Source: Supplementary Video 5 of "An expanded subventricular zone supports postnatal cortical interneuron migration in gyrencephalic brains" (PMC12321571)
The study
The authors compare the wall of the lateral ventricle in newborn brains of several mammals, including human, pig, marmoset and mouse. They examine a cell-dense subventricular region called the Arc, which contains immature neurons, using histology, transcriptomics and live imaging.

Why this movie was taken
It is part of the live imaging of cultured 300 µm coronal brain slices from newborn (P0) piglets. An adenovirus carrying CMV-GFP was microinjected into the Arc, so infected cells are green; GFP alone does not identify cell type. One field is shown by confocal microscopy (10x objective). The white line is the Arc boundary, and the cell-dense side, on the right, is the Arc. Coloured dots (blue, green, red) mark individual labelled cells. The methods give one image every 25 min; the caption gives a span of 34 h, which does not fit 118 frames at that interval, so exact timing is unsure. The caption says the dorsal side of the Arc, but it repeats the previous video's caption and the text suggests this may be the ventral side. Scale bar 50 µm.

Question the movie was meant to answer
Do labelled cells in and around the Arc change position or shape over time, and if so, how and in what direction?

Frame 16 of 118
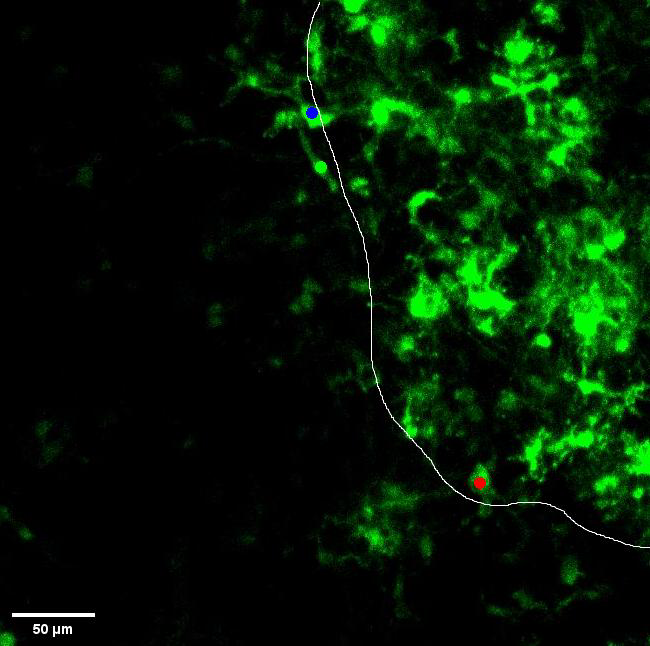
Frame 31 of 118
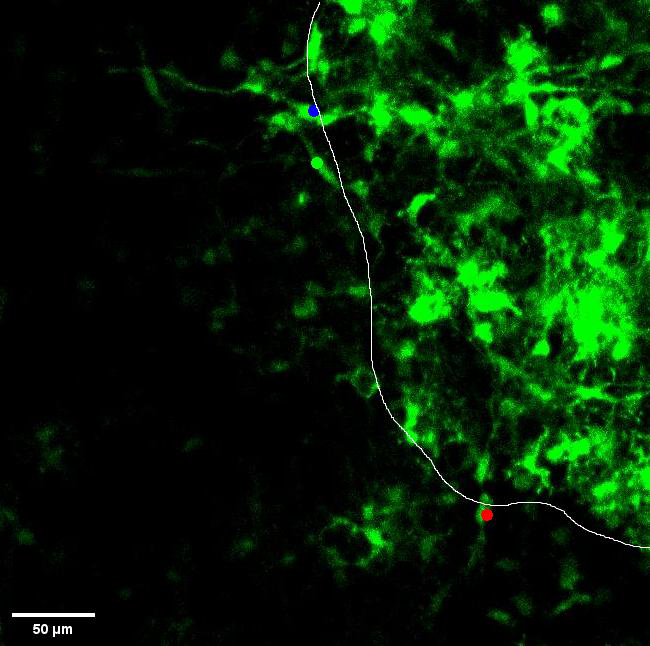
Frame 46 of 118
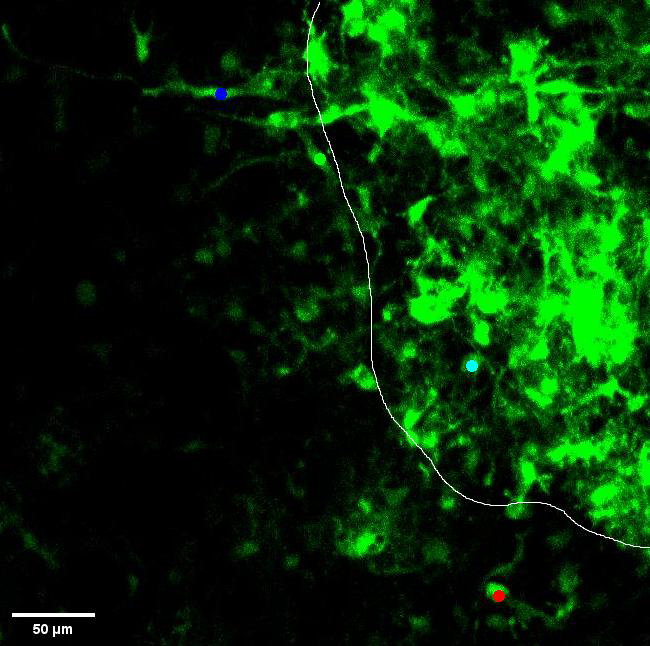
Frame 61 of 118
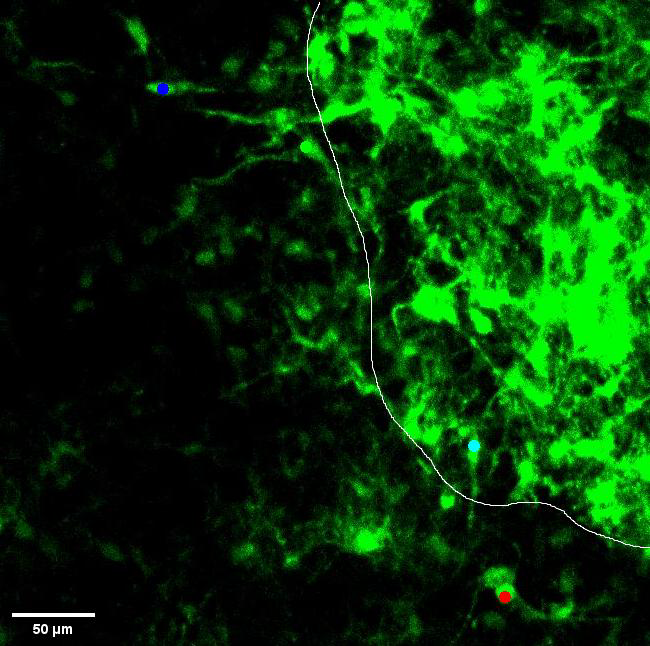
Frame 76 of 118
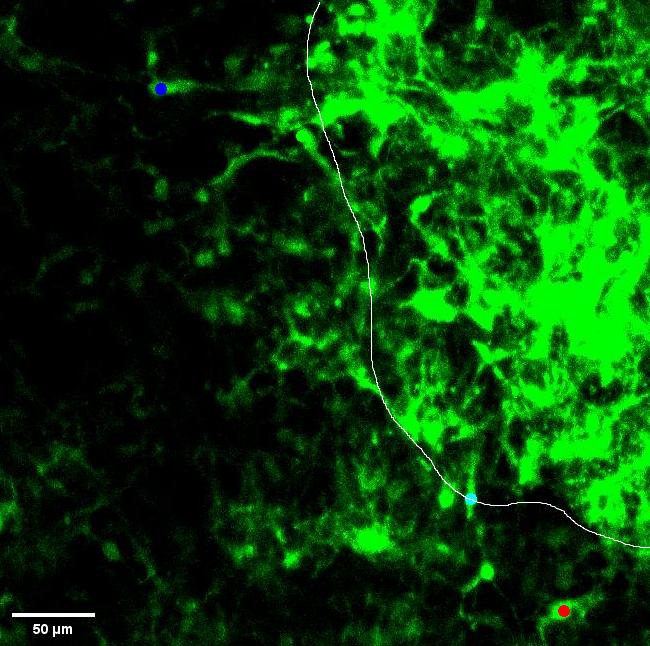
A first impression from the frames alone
The same narrow lane is used in both directions by successive cells. Seen: the red-marked cell moves down to the border near the lane's end (frames 4–31). The inner body from its apparent division moves back up close to the same line (31–41). The fourth marked cell then comes down it (44–74) and crosses within about 10–15 µm of where the red-marked cell crossed. A thin strand lies along part of the line at frame 31. Inference: a lasting scaffold such as a vessel, glial fibre or chain of unlabelled cells may carry two-way traffic to a fixed exit. This shared, bidirectional route is not described in the notes. It rests on three bodies, and the fourth cell emerges near where the returning body was last followed, so it might even be that body turning back.

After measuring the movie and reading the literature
Returning body retraces an earlier cell; next doesn't
In one newborn pig brain slice, one body that appears to come from a cell division at the edge of a neuron-rich zone moves back in along the last part of the incoming path, while a later cell leaves to one side, so a lasting two-way lane is not shown.

The first reader proposed a narrow lane in the Arc used both ways by successive cells, hence a lasting scaffold. The decisive tests (depth, glia or vessel label, lineage colour, and a shifted-track null for whole paths) could not be run or were not run. What can be checked is three bodies in one movie: one of them moves inward, and only one of the two later bodies retraces the first.

Seen. The red-marked cell reaches the border from the upper right, not from the stationary bright cell. It looks rounded at frame 28 and is two aligned bodies at frame 31. The inner body moves about 59 µm back inside by frame 42. It overlaps the last ~27 µm of the incoming path to about 1-2.5 µm; the earlier incoming path lies 7-16 µm away.

The cyan cell descends almost straight, 5-7 µm aside near the border and 10-15 µm higher up. It is probably not the returning body: it first separates at frame 46, about 18 µm from where that body was at frame 42, with no trace joining them. That is not proof.

The strand score in the mother lane is high around division (77th-93rd percentile, frames 24-41) and lower later (12th-55th), but was also 78th at frames 1-3. The cyan lane scores 64th-91st in most windows, including before that cell arrives, and a steady band lies near it, so a lasting labelled feature there cannot be dismissed. Exit closeness is ambiguous: chance is 0.038 for one pre-named pair on the whole border, 0.11 on the lower border and 0.23 for any pair of four.

Inferred, at about even odds: one migrating cell divided along its axis, one daughter left backwards along the mother's process or vacated track, and a neighbour later left nearby. Division, cell type and mechanism are untested. A guide wide enough for both tracks remains possible; the paper shows glia around ventral DCX+ clumps in fixed tissue. The blue dot also shifts about 24 µm back towards the Arc, so inward movement may not need division.

In Video 4, none of three tracked cells returns. Fig. 3 and Supplementary Figs. 12 and 13 show outward or unsigned movement and no shared lane. The nearest paper opened, PMC8583928, already describes neuroblasts dividing while migrating and scaffolded routes. What is left as new is one retracing daughter, n=1.

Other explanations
(a) Lasting guide 10-20 µm wide (vessel, glial fibre, neuroblast chain) shared by all three. FOR: ventral DCX+ clumps lie among BLBP+/GFAP+ cells; red and cyan run 6-9 µm apart at y 425-485 and cross outside the border; whole-border chance for one named pair is 0.038, and a steady band lies near the cyan track. AGAINST: two distinct tracks separated by up to 15 µm; no lasting line in the mother lane; lower-border chance 0.11, any pair of four 0.23; an unlabelled guide is untestable. About 0.25.
(b) Cyan is the returning daughter turned back. FOR: 18 µm apart over f42-46, reachable at its earlier ~5 µm/frame. AGAINST: it was heading up-right, and no diagonal trace is seen in the kymograph. About 0.1.
(c) No division; two overlapping cells separate. FOR: projection, dot over the body, no nuclear label. AGAINST: single rounded body then aligned pair. About 0.13.
(d) Drift or dot artefact: drift excluded; dot offset adds a few µm. About 0.02.

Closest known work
Nearest opened: PMC8583928, review: postnatal neuroblasts divide while migrating in the rodent RMS and use chains and vessels as routes. Left as possibly new: one daughter retracing the incoming path, in piglet Arc, n=1.
PMC12321571 (source, opened): glia-associated ventral clumps, dividing DCX+ progenitors; no live return found.
PMC2780296 (opened): stable chains with cells moving inside them; 'exploratory' neuroblasts. No daughter retracing in passages read.
PMC7838331 (opened): astrocytes and vessels as scaffold.
PMC4324876 (opened): about 70% of control RMS neuroblasts moved towards the OB.
PMC4422745 (opened): opposite protrusions very rare in control neuroblasts.
PMC3236753 (not opened): multidirectional neonatal interneuron migration in vivo.

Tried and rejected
Straight-line ridge contrast put the visible strand (f29-33) at only the 42nd-62nd percentile, so its negatives do not count; replaced by the best-path score. First exit null used a broken piece of the border (any pair 0.37, named pair 0.075); replaced with the full line. The stationary bright cell was rejected as origin of the mother and end point of the daughter; the cyan dot does begin on it or over it. A static streak near (490,470), about f35-60, appears only after the division and remains unexplained.

